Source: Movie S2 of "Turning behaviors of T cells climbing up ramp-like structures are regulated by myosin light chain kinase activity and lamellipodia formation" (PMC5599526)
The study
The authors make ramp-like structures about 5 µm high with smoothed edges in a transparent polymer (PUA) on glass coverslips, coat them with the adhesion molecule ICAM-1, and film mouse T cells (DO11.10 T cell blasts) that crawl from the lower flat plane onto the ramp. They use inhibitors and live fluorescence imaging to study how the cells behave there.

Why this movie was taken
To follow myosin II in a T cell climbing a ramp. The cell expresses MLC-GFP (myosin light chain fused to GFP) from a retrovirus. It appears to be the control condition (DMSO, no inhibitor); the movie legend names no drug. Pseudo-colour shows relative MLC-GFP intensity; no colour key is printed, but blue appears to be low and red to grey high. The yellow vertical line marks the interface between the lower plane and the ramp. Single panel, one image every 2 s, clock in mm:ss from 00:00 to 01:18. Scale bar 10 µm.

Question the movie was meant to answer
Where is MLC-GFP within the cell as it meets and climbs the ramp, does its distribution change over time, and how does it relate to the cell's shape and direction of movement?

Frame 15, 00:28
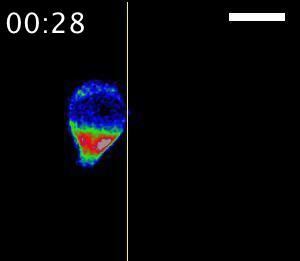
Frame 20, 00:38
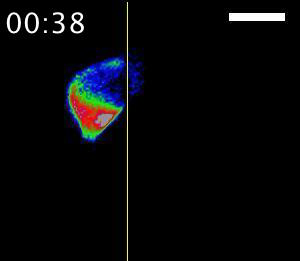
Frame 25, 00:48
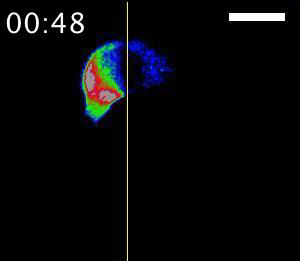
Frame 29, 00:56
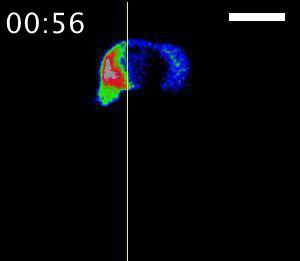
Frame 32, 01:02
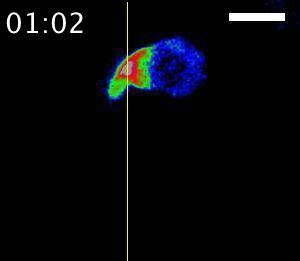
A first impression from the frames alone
The contractile pole changes sides through two coexisting myosin maxima, not by one patch sliding round the rear. Seen: the single ramp-side MLC-GFP maximum gains an outer partner (00:30-00:34). From 00:40 to 00:50 two patches coexist on opposite rear flanks with a lower saddle between them, in dim frames (00:44, 00:46) as well as bright ones (00:48). The ramp-side patch then shrinks, and by 00:54 one patch lies behind the new front. Brightness fluctuation scales the whole cell, so it does not easily explain a saddle that persists or a change in which patch is larger. Inference: the cell may turn by adding a second contractile domain and letting the first decay, so front-rear polarity is never lost. One pole dragged round by cortical flow should show a single travelling peak. The notes describe the maxima but do not draw this distinction. The companion flat-surface movie shows flank-to-flank shifts, so the ramp may not be needed.

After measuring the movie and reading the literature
Turning T cell swaps between two myosin patches
In one T cell turning onto a ramp, two bright patches of the motor protein myosin sit on opposite sides of the cell's rear for about ten seconds, and the brighter side changes while a dimmer gap lies between them; whether new myosin assembles, flows across or the patches finally merge was not tested.

The tests that would decide how the myosin side changes, a perimeter kymograph of raw intensity with a volume marker over many turns and bleaching of one patch, could not be run on these coloured movies. What follows rests on one completed turn in one ramp cell, with partial support from one cell on a flat surface.

The cell runs along the foot of a ramp with most MLC-GFP on the ramp side of its head-tail junction, then bends and climbs, ending with one patch behind its new front. From 00:40 to 00:50, in 6 of 6 frames, two maxima 4-5 um apart lie on opposite flanks with a dimmer gap, for example 0.98/0.71/0.97 in colour rank at 00:48, and raw channels agree (140/40/141). The outer share of top-range area rises from 0.44 at 00:40 to 0.87 at 00:54, changing lead at 00:40-00:42. A brightness change of the whole cell cannot reverse this ratio, and one compact sliding peak does not fit.

Several measurements speak for a less tidy process. The ramp-side patch rebounds at 00:48. The peaks draw together at 00:50-00:52 as the outer patch broadens, so they may merge. A similar pair came and went at 00:14-00:16. The partner seen at 00:30-00:36 is mid-junction and nearly vanishes at 00:38; a separate far-flank maximum before then is weak, so outward movement of the mid patch is possible.

In the flat-surface movie S5, opposite-flank maxima coexist in 14 of 15 frames from 24 to 38 and the larger changes side, but the dips are shallow and the return change passes through the middle. The CK636 movie shows two maxima in 18 of 65 frames without a demonstrated change of side; ML7 was not measured.

Seen, then, is coexistence with change of lead. Untested are local assembly, contraction, lasting polarity and cause. A ring round the neck viewed from above remains a serious rival.

The paper reports dynamic packets, ramp-side bias and alternation in 28 of 40 cells on flat surfaces. Fig 5A(ii) shows this cell with two white patches and arrows on both flanks, while (iii) shows the outer flank only red. The model in Fig 7 draws one patch. A turning model has a second myosin maximum competing with the first. I found no paper describing flank exchange in T cells, but source ref 27 was not available. This is a small refinement of an alternation the authors already reported.

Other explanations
(1) Thickness or projection: a contractile ring round the neck, or flanks wrapped at the ramp foot, would give two bright edges with a dimmer middle, and tilt would change which is brighter. For: no volume marker; 5 um ramp; pMIG commonly carries IRES-GFP (general knowledge; Methods do not say whether it was kept), so free GFP may contribute. Against: coexistence and change of side also on flat ICAM-1, which weakens the ramp version but not the ring version. About 0.25.
(2) Movement or spreading of one domain: the patch splits, its outer part moves out, and the halves later merge. For: mid patch at 00:30-00:36, convergence at 00:50-00:52, mid-junction maximum in S5 at frames 39-41. Against: stable gap and fairly fixed flank positions at 00:40-00:48. About 0.25. A simple single sliding peak is disfavoured, about 0.05.
(3) Display scaling, brightness fluctuation or JPEG blocks. Against: a global change cannot reverse the ratio of two patches; gap in raw channels; the authors' Fig 5A(ii), in another palette, shows two white patches in this cell. About 0.03.
(4) An organelle excluding myosin mid-junction: could explain the gap, not the change of side; untested, may coexist.

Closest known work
Nearest, opened: PMC5599526 (source). Same cell, packets and left-right alternation on flat surfaces; it does not say whether the side changes by sliding or by exchange. That manner, in one ramp cell and one flat cell, is all that is left as new.
PMC5705165 (opened): free-boundary actomyosin model; a second small myosin maximum appears at the boundary and competes with the main one, and asymmetric myosin gives turning. Differs: theory of lamellipodial cells, no flank exchange in T cells.
PMC8595366 (opened): neutrophil-like cells, myosin II relocalisation in optogenetic repolarisation. Differs: front-rear, not left-right.
PMC4136924 (opened): myosin IIa-GFP clusters at the posterior membrane of T cells on ICAM-1. Differs: no turning analysis in the passages read.
PMC13015316 (opened): front and rear NMII pools and neutrophil persistence. Differs: no flank exchange in the passages read.
PMC3310873 (not opened; abstract): alternating pseudopods in Dictyostelium.
Ref 27 of the source, cited for myosin II packets near T cell head-tail junctions, was not found in the open search and was not read.

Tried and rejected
First peak finding gave false maxima beside the yellow line; fixed by interpolating a wider strip and ignoring it. A perimeter-angle kymograph was written but the script stopped at frame 32 before plotting; replaced by patch-to-patch profiles, so the perimeter kymograph named as the refuting test was not obtained. Display scaling rejected by the raw-channel test. One stable outer partner from 00:30 rejected, because it has no top-range area at 00:38; a clean three-site sequence was also not established, since the third maximum is weak and missing in frame 20. S3 counts were dropped as evidence for exchange because the pairs were not sorted by flank.

